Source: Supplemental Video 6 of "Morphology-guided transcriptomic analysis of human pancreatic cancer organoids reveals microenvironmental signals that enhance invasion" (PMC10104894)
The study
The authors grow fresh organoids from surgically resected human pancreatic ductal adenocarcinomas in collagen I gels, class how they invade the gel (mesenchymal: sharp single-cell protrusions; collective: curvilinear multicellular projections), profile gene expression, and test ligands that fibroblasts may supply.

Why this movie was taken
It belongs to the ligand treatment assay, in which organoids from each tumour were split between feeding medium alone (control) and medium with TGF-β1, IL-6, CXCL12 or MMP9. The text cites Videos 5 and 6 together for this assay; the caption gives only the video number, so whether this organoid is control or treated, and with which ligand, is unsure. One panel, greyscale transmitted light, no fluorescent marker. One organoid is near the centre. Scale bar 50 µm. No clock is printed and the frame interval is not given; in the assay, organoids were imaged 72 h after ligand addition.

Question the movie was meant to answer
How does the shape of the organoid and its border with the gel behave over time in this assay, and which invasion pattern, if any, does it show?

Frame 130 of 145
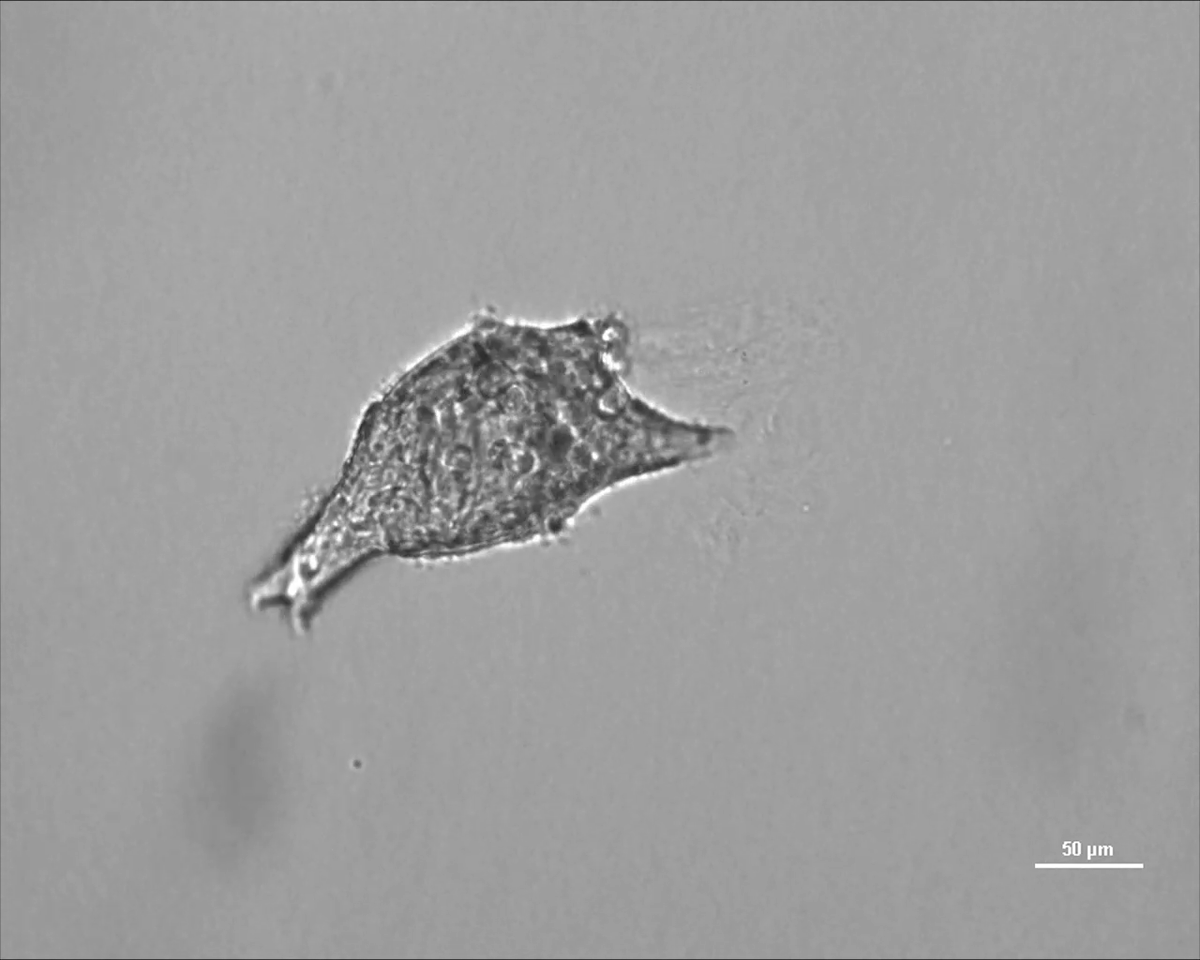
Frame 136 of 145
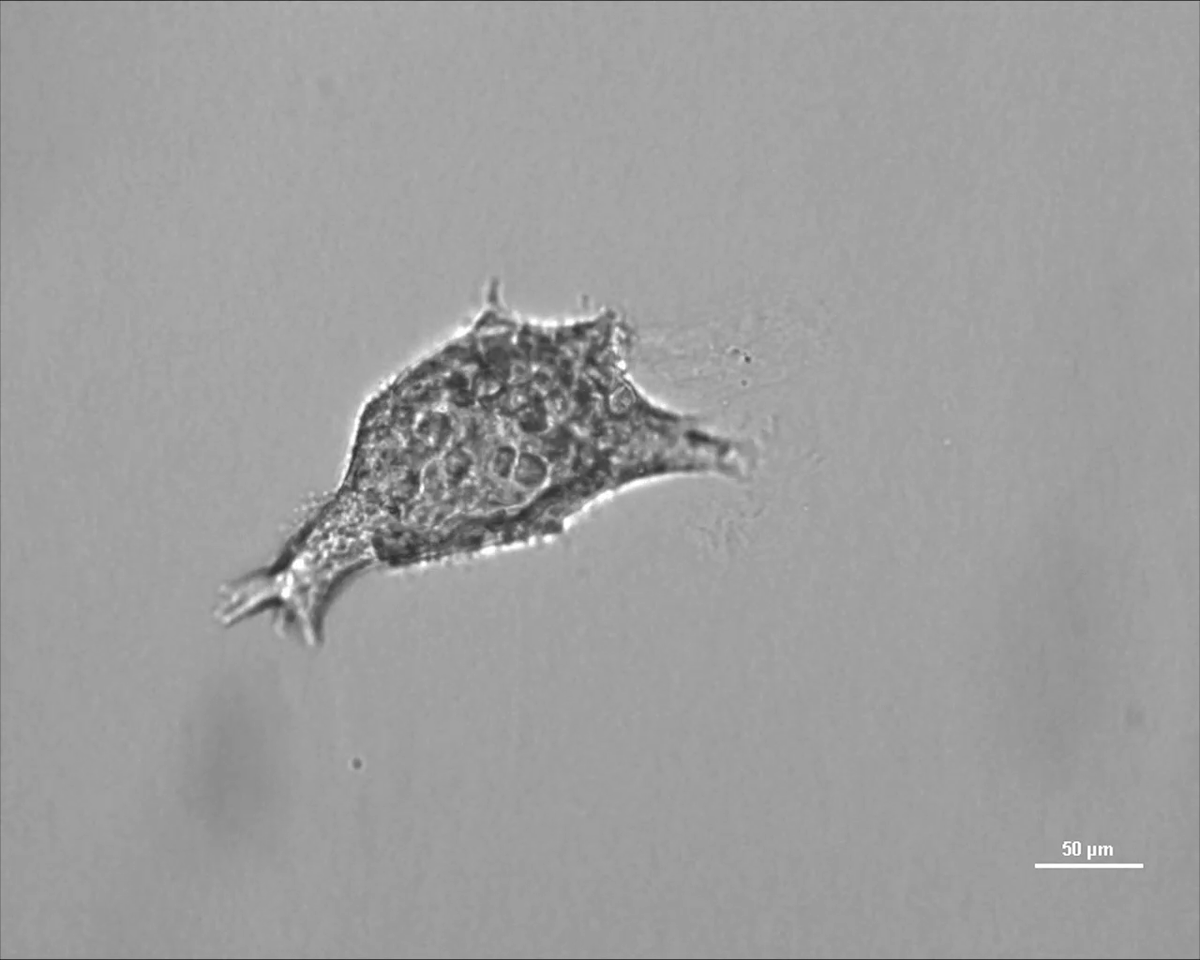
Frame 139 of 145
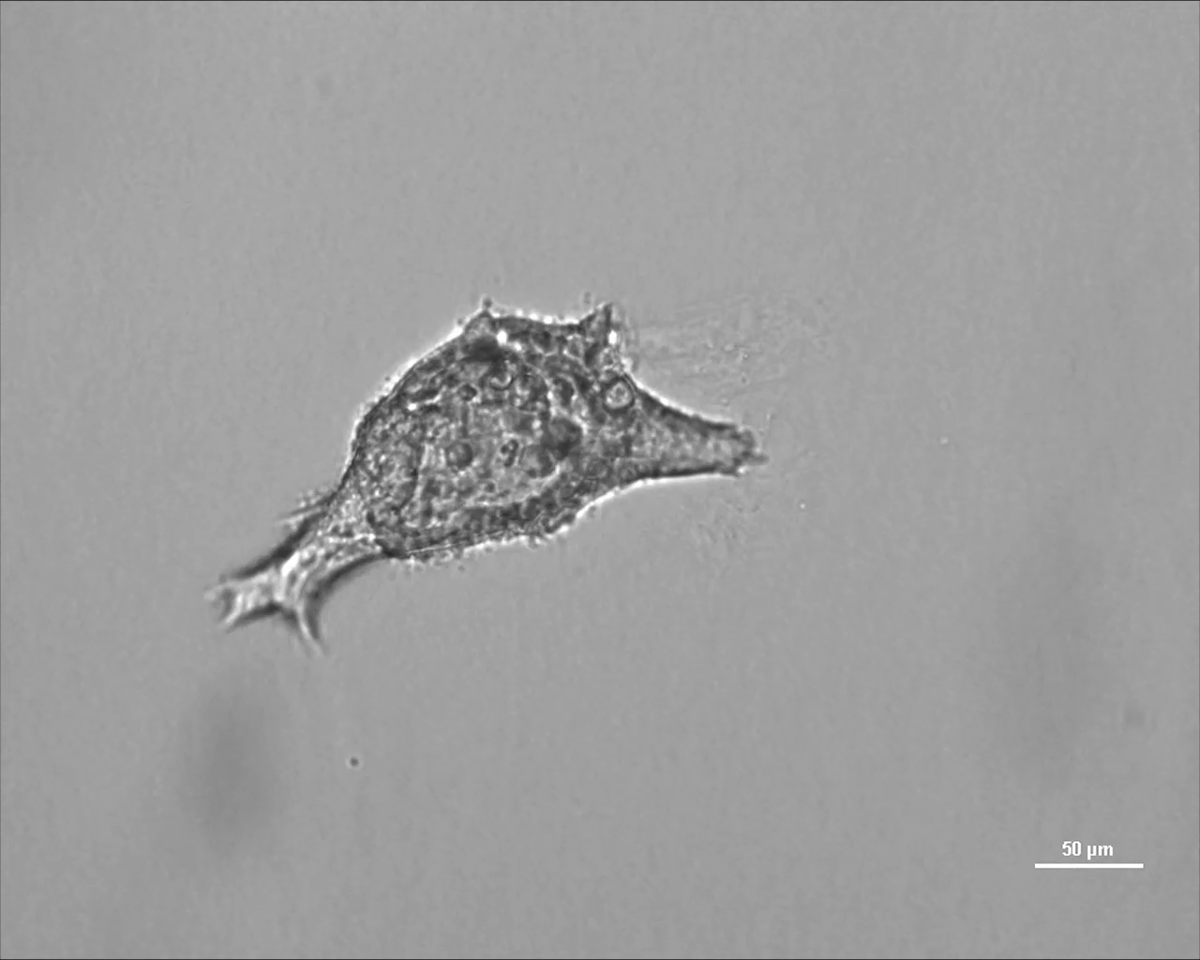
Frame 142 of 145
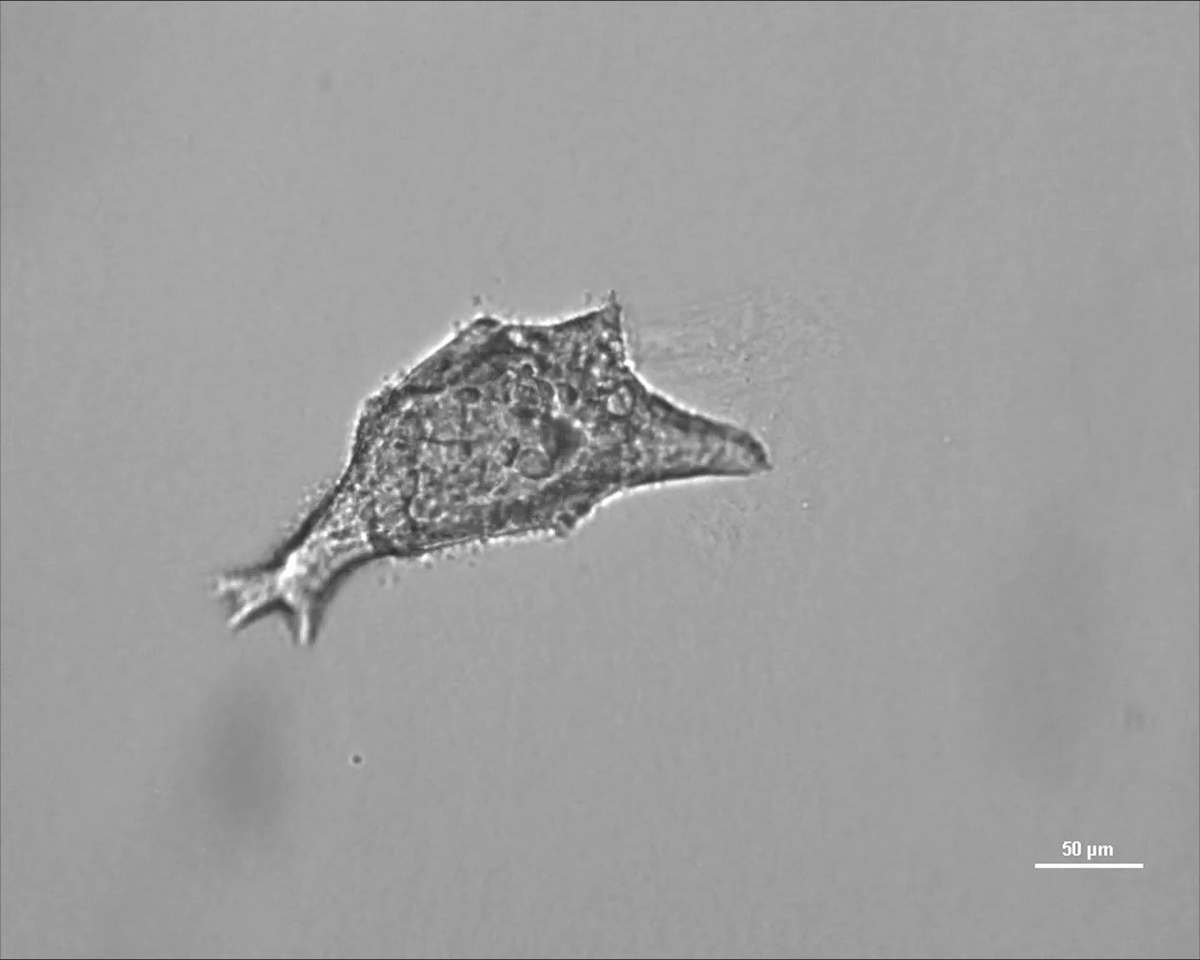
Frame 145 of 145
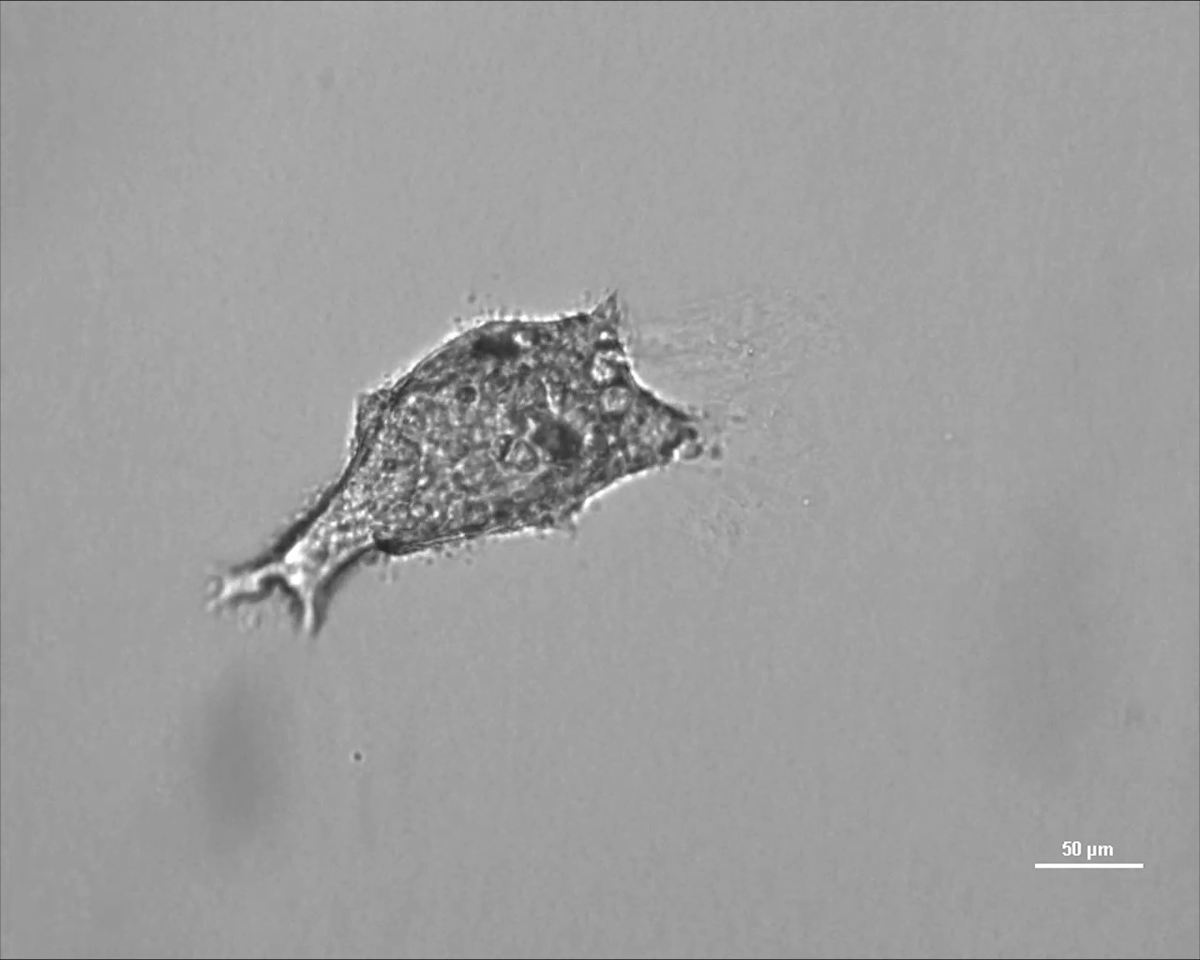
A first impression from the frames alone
The longest second front fails abruptly while the opposite front holds, leaving a trail of beads. Seen: a thick hooked beak at 142 is a short wedge at 145, fringed by small round beads with more in the gel beyond. The forked first front keeps its reach. Inference: failure is local (loss of grip or a cortical break) rather than a whole-organoid contraction. The beads could be blebs, broken retraction fibres, shed large vesicles or migrasome-like remnants. Depositing cell material along a failed track would be a distinct consequence of recoil.

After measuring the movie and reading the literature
Invading tumour tip collapses, leaving small round bodies
In the last frame, one of two opposite invading tips of a single human pancreatic cancer organoid blisters and snaps back by about 25 micrometres, leaving a few round bodies of about 4 micrometres; the tips had shortened and regrown ten times before, but this loss is unusually bulky and the movie ends before anyone can see whether this tip recovers.

One organoid and one clear bead-leaving collapse, in the movie's last frame, carry this finding. Recovery, viability, membrane identity and force could not be tested.

The organoid in Video 6 invades collagen from two opposite poles. About every third frame is a copy, so the event is two true steps. At 142 the right front is a solid beak. At 144 it reaches as far, but its last ~20 µm has become a cluster of round vesicles. At 145 the tip has lost 24.5 µm and the front 57% of its area, while the organoid lost 5%. The gel stays in focus, so the loss is real.

About three clear round bodies and several faint ones remain where the front had been, the clearest about 4 µm wide; none lies beyond the old tip. At similar focus, two sites were empty or nearly so before. The clearest body lay under the front and cannot be tested; two faint sites are not clean. As vesicles were on the tip before it recoiled, former blebs are the simplest identity, inferred without a marker.

Retraction itself is common here. The two fronts show 11 losses of 5 µm or more; all 10 earlier ones recovered, including 25.6 µm at the left front. Against calling the last one ordinary, its area loss is 3.4 times any earlier right-front step, and the 3 earlier right losses viewed before and after left no comparable beads.

The first reader's 'opposite front holds' is only partly right. Its furthest reach is kept, but one prong vanishes and leaves round ghosts, so a shared trigger is possible. The core shifted 2.3 µm away from the failed tip, the largest of 27 late steps. That agrees with tension release but does not separate lost grip from a broken cortex.

A large retraction stroke with tip blebbing is the best explanation (about 65%); injury or death of the leading cell is the main rival (about 22%). Video 5 shows no match (0 of 1).

The paper reports end-point shape only, in Figures 1 and 6 and Supplemental Figure 4. Intermittent extension and retraction of branches is known in mouse PDAC organoids in collagen, and back-and-forth growth in human mammary organoids. What remains new is a single sighting of vesicles and debris at a collapsing collective front: a new case of a known kind.

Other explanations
1. Local injury or death (apoptotic blebbing) of the leading cell, about 22%. For: large vesicles, ragged edge, outlying area loss, no recovery seen. Against: rest of organoid intact; no earlier collapse was terminal. Needs a viability marker or later frames; cannot be run.
2. Mitotic rounding of a leader cell, about 3%. Against: no round mitotic cell seen.
3. Migrasomes or a specific track-deposition process, about 4%. For: bodies in the former footprint. Against: about 4 µm wide, large for migrasomes (0.5-3 µm, established knowledge); vesicles precede recoil; no visible fibre carrying them; no marker.
4. Focus change or drift, under 2%.
5. Whole-organoid contraction, under 4%: area -5%, left reach kept; the left prong loss means a shared trigger is not excluded.
6. Older debris uncovered (a rival for the beads only, not the recoil): unlikely for (736,419) and (753,458); not testable at matched focus for the clearest body; possible for some faint ones.

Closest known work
Nearest: PMC9445099 (opened), mouse PDAC organoids in collagen I. Same: 'characteristic back and forth cellular motion... with intermittent extension and retraction of one- to two- cell-wide branches'; leading cells retract protrusions, tips round up. Differs: mouse, floating gels; no beads in the passages read. Left as new: only the vesicle cluster before collapse and the bodies after it, seen once in one human organoid.
PMC8115695 (opened): human mammary organoids; discontinuous elongation with back-and-forth leading cells. Differs: normal mammary tissue; no beads in the passages read.
PMC6089916 (opened): single fibrosarcoma cells in collagen retract pseudopodia; temporary blebbing around the nucleus. Differs: single cells, not a collapsing tip.
PMC11081009 (opened): retraction fibres left by retracted protrusions carry migrasomes; commentary.
PMC10753850 (opened): blebs as a source of extracellular vesicles in cancer; commentary.
PMC11161601 (opened): no match for 'retract'.
PMC11473597 and PMC6461924: search abstracts only.

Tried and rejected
Loose segmentation and cumulative gel drift were unreliable and replaced by a tighter mask and pairwise gel matching. The upper gel region was contaminated by cell edges (NCC 0.12). The first before-test for beads used frames 99-120, which are at another focus; repeated at 129-135, where it clears two bodies, is unclean for two faint ones, and cannot test the clearest. My first draft called the event simply ordinary; the count of area losses went against that and the probability was lowered. Drift, focus and whole-organoid contraction were rejected as main cause. Six searches found no report of an organoid front leaving beads on recoil; a limited search.

